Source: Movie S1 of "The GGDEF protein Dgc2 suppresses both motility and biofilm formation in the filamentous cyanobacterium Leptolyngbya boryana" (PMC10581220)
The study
The authors compare strains with and without a working dgc2 gene, which encodes a GGDEF-motif protein (a putative diguanylate cyclase, the type of enzyme that makes the signalling molecule c-di-GMP). They examine single filaments, colony patterns and biofilms.

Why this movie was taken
It compares the strains at the level of single filaments on solid (agar) medium, under an optical microscope with a 4x objective. No fluorescent marker is described; the images are greyscale and filaments appear dark on a pale background. There are four labelled panels: upper left, wild type (WT, strain dg5); upper right, dgc2− (IS200 transposon inserted in dgc2; the caption says "upper middle", but the label is upper right); lower left, Δdgc2 (dgc2 replaced by a kanamycin resistance gene); lower right, Δdgc2;dgc2ex (the deletion strain with dgc2 expressed from a plasmid). The printed clock runs from 00 to 20 min; frames appear to be about 1 min apart. Scale bars 100 µm.

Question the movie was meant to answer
Do single filaments change position on the agar surface over 20 min, and does this differ between the four strains?

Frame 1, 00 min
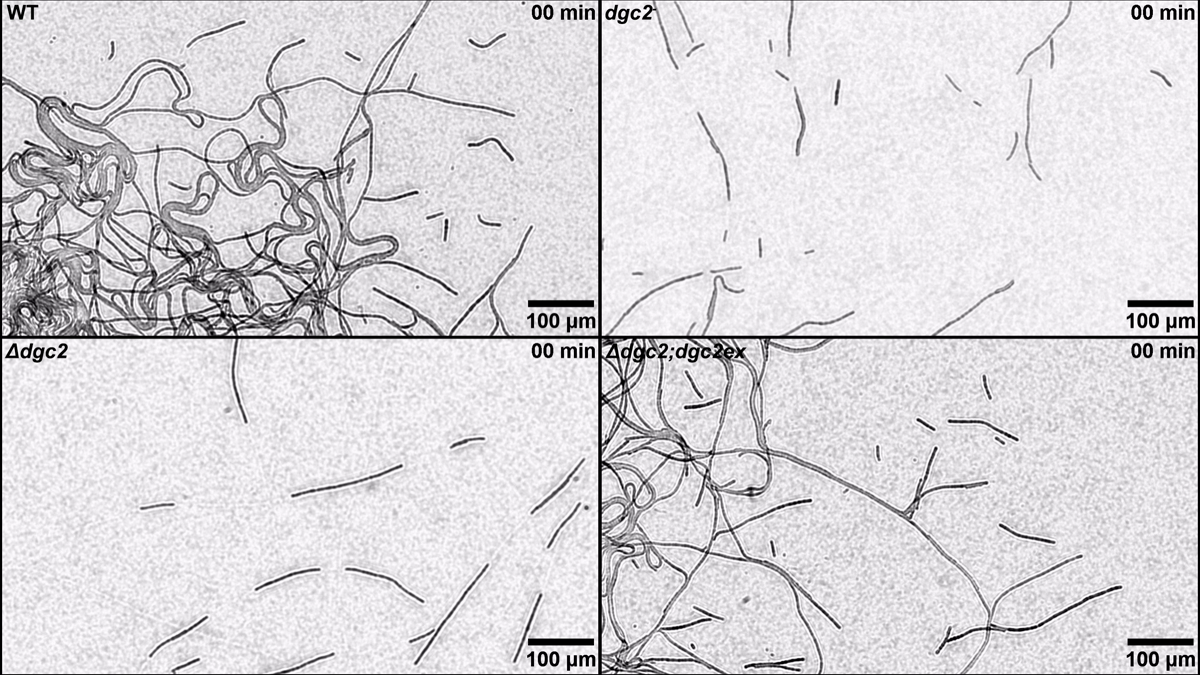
Each dark thread is a filament of *Leptolyngbya boryana*, a chain of cells that divide along its length, so the whole chain must move as one unit. In other filamentous cyanobacteria, gliding on a surface is usually linked to type IV pili and secreted polysaccharide slime. In many bacteria, high c-di-GMP favours staying attached and low c-di-GMP favours moving. If Dgc2 makes c-di-GMP, its loss could release filaments to glide; the film tests this, with the plasmid-borne copy checking that any effect comes from dgc2.

At time zero the two strains with working dgc2 already share an architecture. Wild-type filaments, and to a lesser extent the complemented ones, lie in long parallel bundles that fold into hairpins beside a dense mass, with short pieces nearby. This is probably what growth does when daughter lengths stay side by side: cells elongate all along a held filament, and it buckles. Both dgc2-lacking strains instead have mostly separate, straight or gently curved filaments, and two Δdgc2 filaments lie end to end along one arc, as though sharing a path or split from one parent. Dispersal by gliding would fit, but so would sparser plating, breakage or weaker cohesion. One frame cannot show movement.

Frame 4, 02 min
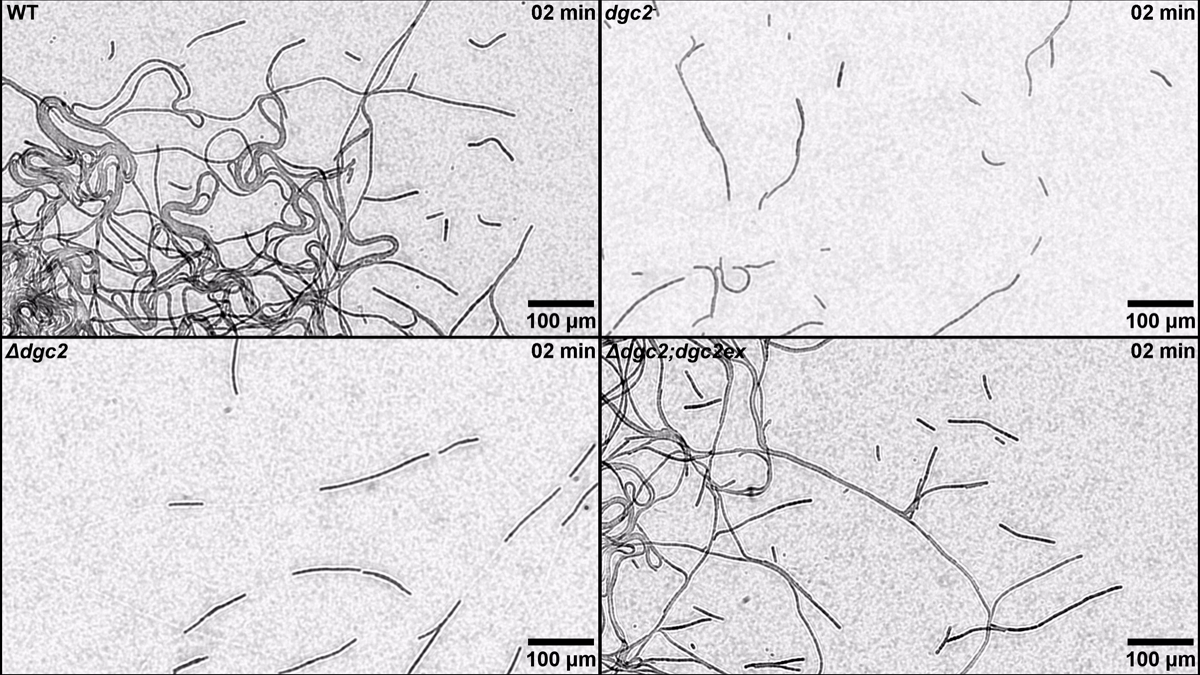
Filaments without dgc2 are gliding, while wild-type filaments hold the same places, both in bundles and as isolated short pieces. Several Δdgc2 filaments advance lengthwise by roughly 40 to 65 µm in two minutes, about 0.35 to 0.5 µm/s, far too fast for growth. Neighbours travel in opposite directions, which rules out drift of the agar or stage and points to each filament's own motor, probably pili pulling or slime-assisted.

Each tail follows the curve its head took: the rear filament of the arc pair closes on its partner, which itself shortens from both ends by more than a third and so is probably two filaments sliding over each other. Another line of filaments follows a faint track, perhaps slime or a groove, and along it one apparent filament separates into two, so cohesion is weak. In dgc2−, one filament snakes through a bend and another curls into a loop.

The complemented strain is nearly all still, but one short isolated piece slides about 9 µm along its axis, at under 0.1 µm/s. The plasmid copy therefore restores holding almost completely, which ties the effect to dgc2; lowered c-di-GMP is a plausible but unmeasured link.

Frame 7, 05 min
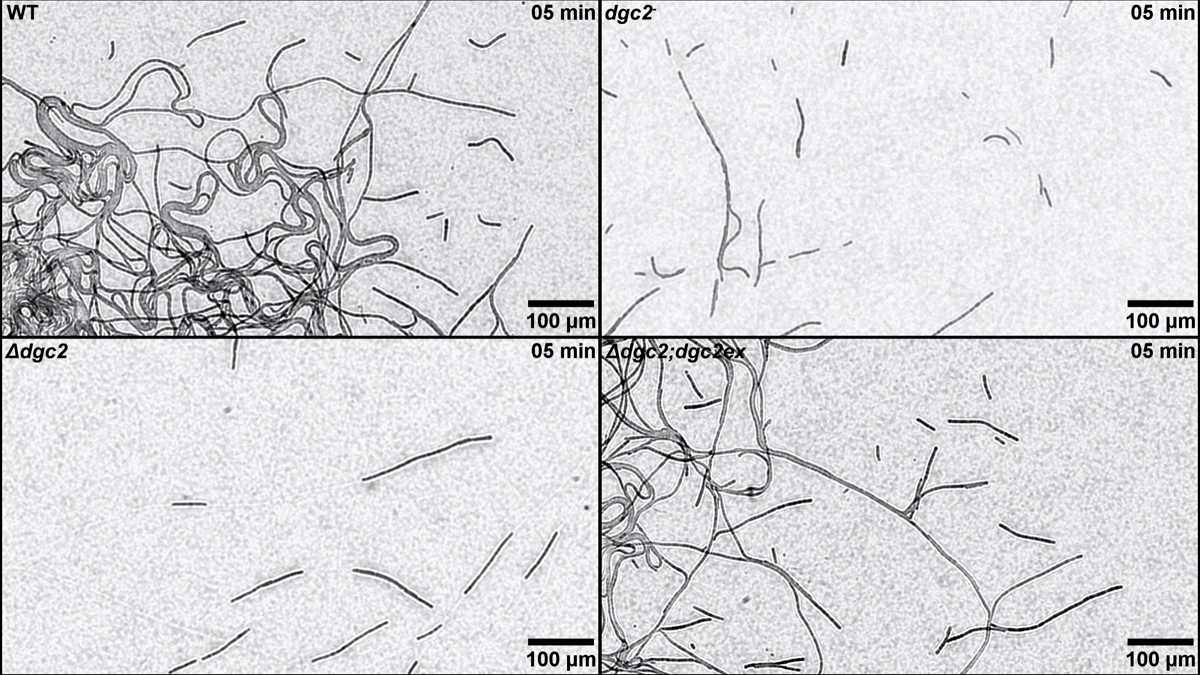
Filaments lacking dgc2 keep gliding, and one has now reversed twice. The short isolated Δdgc2 filament, which had run about 40 µm one way, is back almost at its start by 03 min, then advances again by about 40 µm by 05 min, at up to roughly 0.6 µm/s. Its motor is therefore bidirectional, and its cells must switch polarity nearly together; in *Nostoc* hormogonia, a chemosensory-like system controls where a pilus regulator sits as filaments reverse [PMC12288463], but a similar system here is a guess.

Speeds also differ between filaments. In both end-to-end Δdgc2 pairs the rear filament keeps moving (about 0.35 to 0.5 µm/s) while the leader's front advances more slowly. Each pair shortens to less than its summed length, so the partners must be overlapping side by side rather than joining, probably guided by shared slime.

In dgc2−, one apparent filament parts into a piece that stays and one that glides off, and the loop unwinds alongside a neighbour. Some dgc2− pieces barely move, so losing dgc2 permits motility without every filament using it. Wild-type filaments remain in place. The short complemented piece creeps on until about 04 min and then turns back, so its motor is reversible too, though much slower.

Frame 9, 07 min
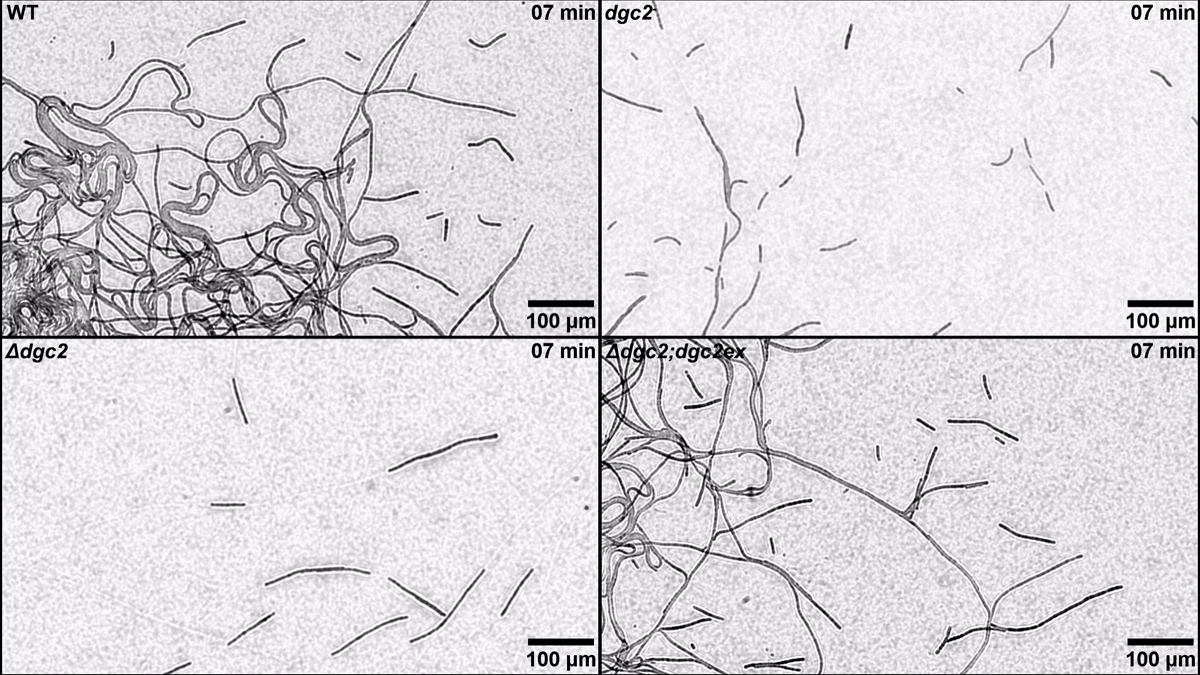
Dgc2-lacking filaments are now sliding past and over one another, and one overlapping Δdgc2 pair comes apart. The leader of the arc lengthens by 06 min, extending back toward the filament behind it. By 07 min it has shortened and its follower has lengthened. The simplest reading is that two side-by-side filaments separated, one reversing onto the oncoming follower, which kept gliding at about 0.45 µm/s. This supports overlap over end-to-end joining and argues that each filament sets its own direction, even in contact. In the other pair the front barely advances, while a darker, doubled stretch travels rearward at about 0.5 µm/s; the former leader has probably reversed and is sliding back alongside its longer partner.

A newly arrived Δdgc2 filament glides in at about 0.7 µm/s, leaving a faint line behind it. That fits secreted slime, although a groove in the agar would look similar.

In dgc2−, long filaments enter from outside and one crosses a neighbour without carrying it along, while several pieces hardly move. Wild-type filaments remain held, including isolated ones, so entanglement alone cannot explain their immobility. In the complemented strain the short piece glides back about 15 µm, at up to 0.15 µm/s, and a looped strand beside the dense mass is being drawn straighter; nearly everything else is still.

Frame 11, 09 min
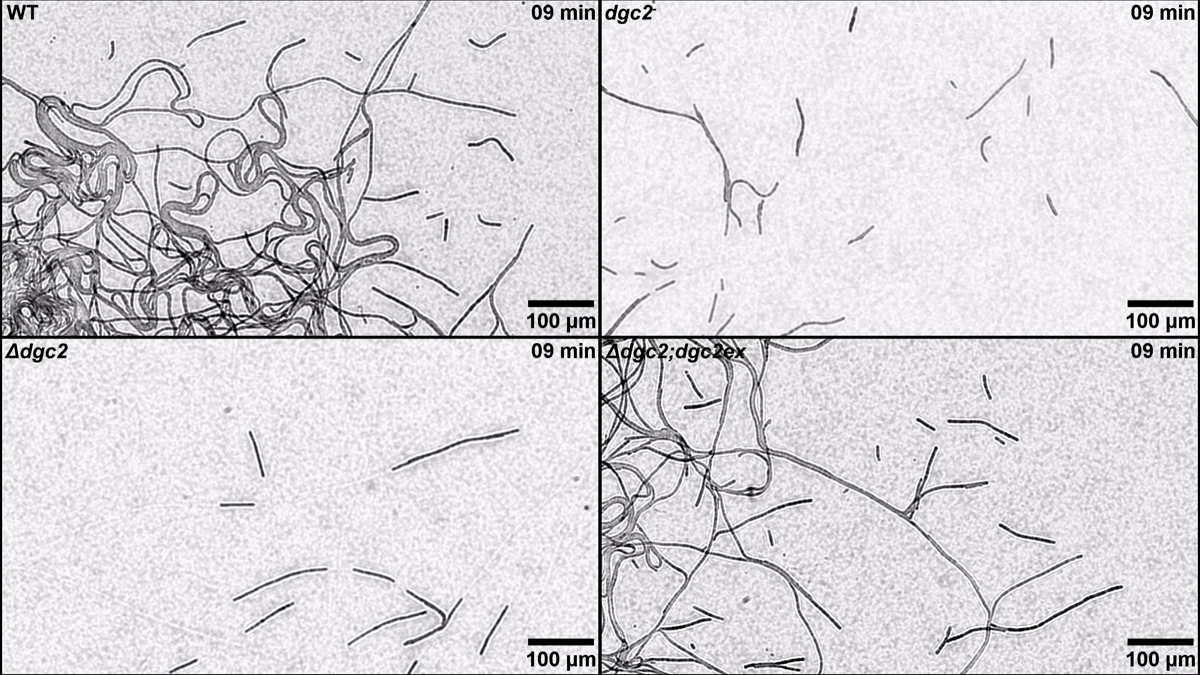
Contact between Δdgc2 filaments looks temporary, and each keeps choosing its own direction. The rear member of the arc lengthens by 08 min, then opens into two by 09 min, one gliding back and a shorter one, about 70 µm, gliding forward. The retreating part is longer than the follower was alone, so it may still be two filaments lying together. Sliding past on a shared path is the likely explanation, although reversals by both would look similar. Ahead, the leader's front bends where it meets a crossing filament, probably deflected along it. The other overlapping pair also lengthens: its front now advances at about 0.25 µm/s as the long member takes the lead, while after 08 min a thin end begins to emerge at the rear, probably the former leader sliding out backward.

The short isolated filament runs about 30 µm forward, then returns part-way, so reversal recurs without contact, whereas the newcomer holds a steady 0.7 µm/s.

In dgc2−, one filament glides in at nearly 0.9 µm/s, while others barely move. Wild-type filaments still hold position. The short complemented piece slides back another 10 µm or so and its neighbouring looped strand keeps straightening, but nearly all complemented filaments stay put, so the strain difference persists.

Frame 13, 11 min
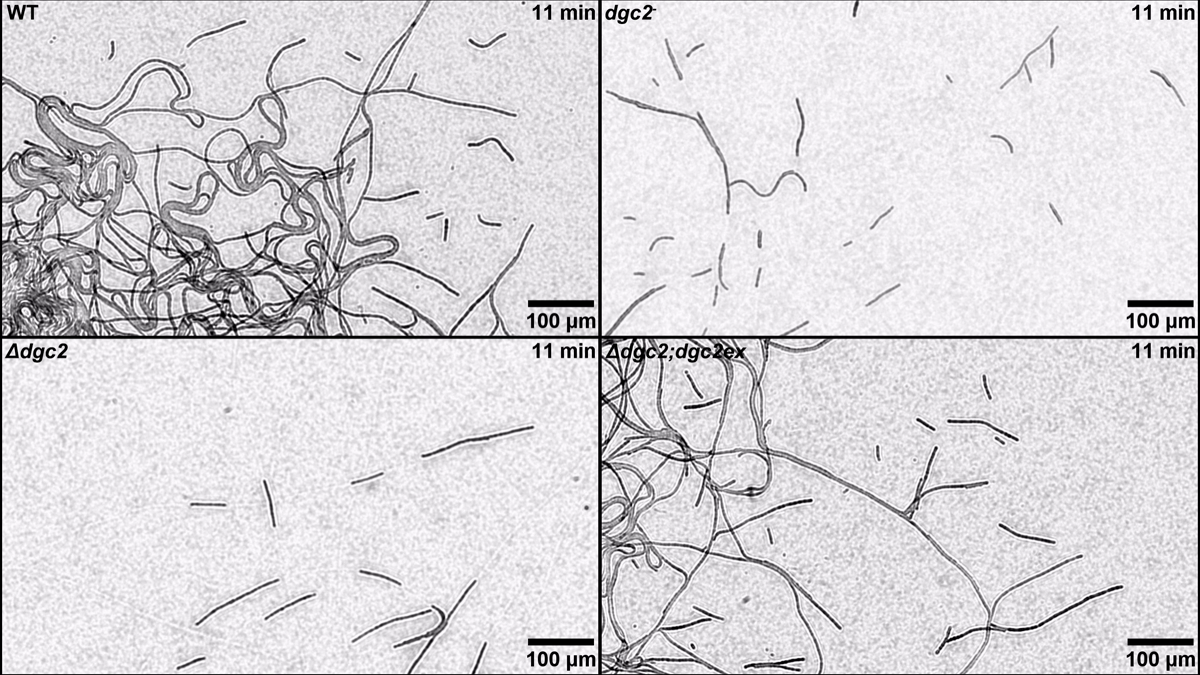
Filaments lacking *dgc2* are now undoing several of their pairings. In the overlapping Δdgc2 pair, the former leader, about 50 µm long, slides out backward at roughly 0.6 µm/s while its longer partner continues forward at about 0.2. This suggests that neighbours shared a path while each motor kept its own direction.

Along the arc, the rear filament retreats steadily, but the shorter one runs forward about 40 µm by 10 min, nearly reaches the leader's tail, then backs off by 11 min. Contact could have triggered this reversal, though isolated filaments also reverse, so timing alone cannot show it. The leader's tail has followed its head into a tight hairpin, so the chain bends readily while gliding. The crossing filament beside it, after gliding toward the hairpin, has begun to back away.

In dgc2−, a short filament slips out from a longer one's path, and the curled filament opens into an S, while some pieces barely move. Wild-type filaments remain in place. In the complemented strain the short piece slows almost to a stop and the looped strand has become nearly straight, while the rest is held.

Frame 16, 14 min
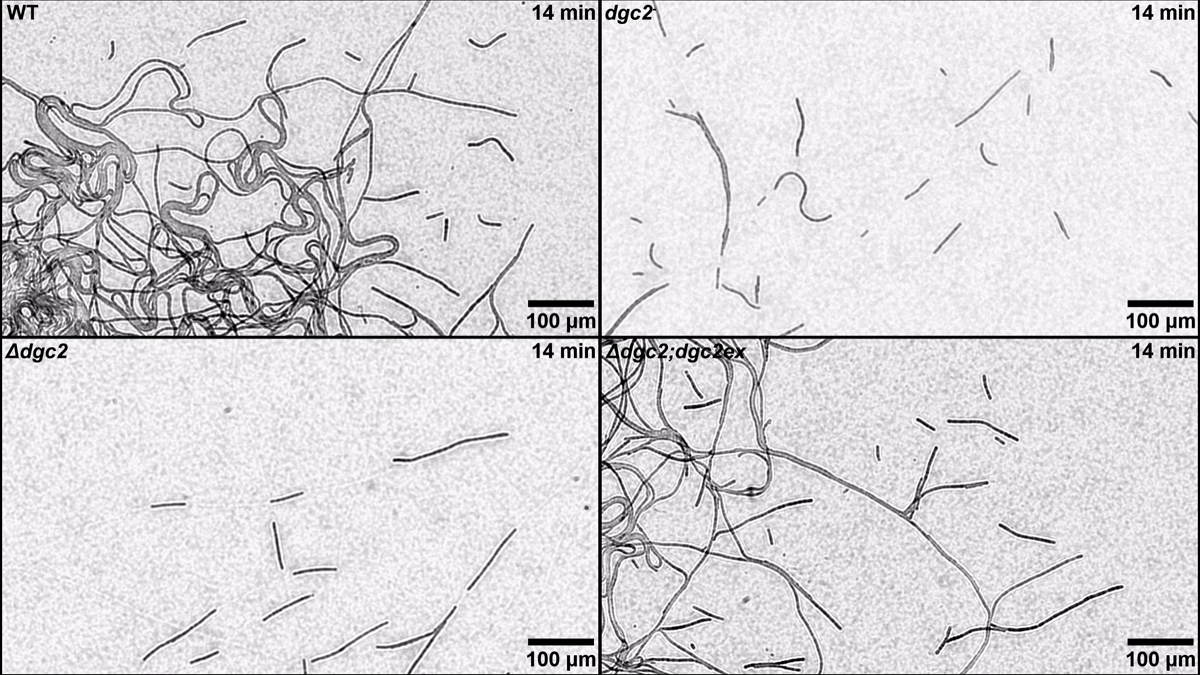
Separated Δdgc2 partners now behave as independent gliders. The short filament that slipped out of its pair runs on about 120 µm in three minutes (roughly 0.7 µm/s), with a faint line behind it that could be slime or a groove. Its longer partner has reversed and follows at only about 0.25 µm/s, while a short doubled stretch on it moves the other way, probably a third filament still gliding alongside. By 14 min the long one's new leading end bends off the line, so an existing path may guide a filament but does not bind it.

The hairpin opens because the former leader's tail follows its head around the bend; a filament of matching length, about 110 µm, now lies along the hairpin's outgoing arm. The crossing filament, about 115 µm long, has slid clear the other way at roughly 0.55 µm/s. So the leader took a new heading by bending, the crosser by reversing. Another filament glides about 70 µm, then backs up slightly as a neighbour nears without visibly touching it, so contact is not required for reversal.

In dgc2−, a long filament threads through its own curve and the S-shaped one pulls free, while some pieces stay put. Wild-type filaments remain held, and complemented ones too, the short piece now resting.

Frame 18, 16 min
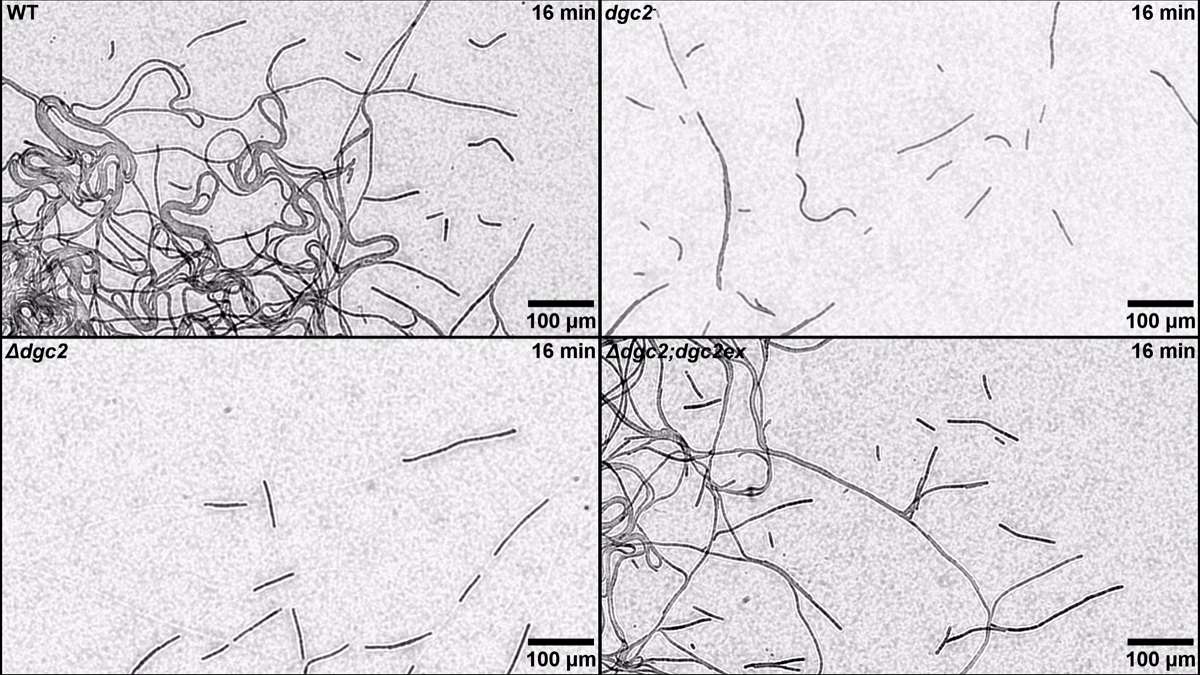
Two Δdgc2 filaments now show how an overlap forms: they meet head-on and slide alongside each other instead of blocking. The short filament that left its pair and the short isolated one close in at about 0.7 µm/s each. By 16 min they look like one filament about 65 µm long, less than their combined 95 µm or so, which supports earlier overlap readings. Another filament, having reversed, crosses that line, briefly touching the short one's tail at 15 min, then continues at about 0.5 µm/s without visibly deflecting.

A newcomer glides in from the field edge, lined up with this crosser but still short of the stretch it had travelled. The longer former partner reverses between 15 and 16 min, withdrawing its bent tip. At 15 min its two apparent ends move apart, which one chain could hardly do by growing, so the small filament lying along it is probably still gliding the opposite way; this reversal happens in contact with a neighbour. Elsewhere, an overlapping set sheds a short filament that trails another along one path.

In dgc2−, one filament glides at about 0.8 µm/s while others stay. Wild-type filaments remain held, and nearly all complemented ones, although the short piece starts to slide again, by about 6 µm.

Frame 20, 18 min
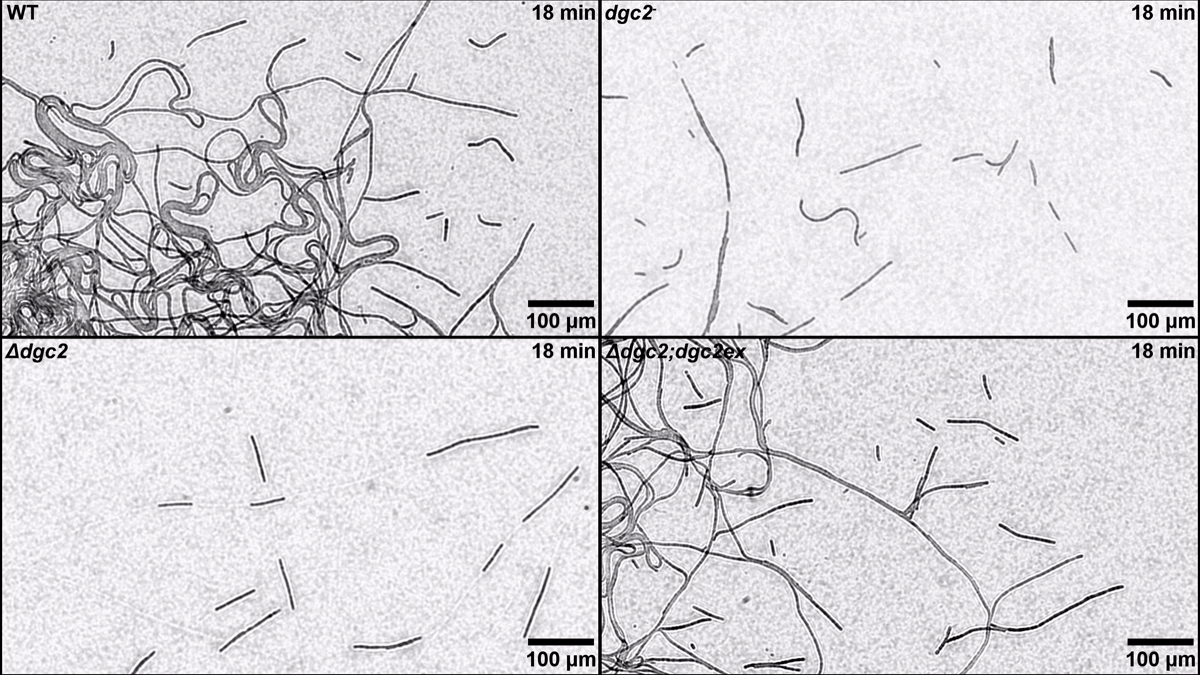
Two Δdgc2 filaments that met head-on have now passed one another. They lay partly overlapped at 16 min, almost end to end at 17 min, and about 90 µm apart by 18 min. Each is close to 50 µm long, matching the pair's combined length. Steady gliding at 0.6 to 0.7 µm/s accounts for the sequence; both rebounding is possible but would need two nearly simultaneous reversals. Contact therefore need not stop or reverse the motor, and these filaments do not stick together, as expected if surface or slime cohesion is weak.

The newcomer only now enters the stretch that the earlier crosser had travelled, at about 0.65 µm/s against the crosser's 0.6, and keeps the same heading; a trail could steer it, but it held this line before reaching it. Another leader slowly outpaces its short follower, and the longer former partner keeps backing away at roughly 0.3 µm/s.

In dgc2−, a filament glides at about 0.75 µm/s and the S-shaped one creeps along its own curve, while others stay. Wild-type filaments remain held, as do the complemented ones apart from the short piece, which slides another 10 µm.

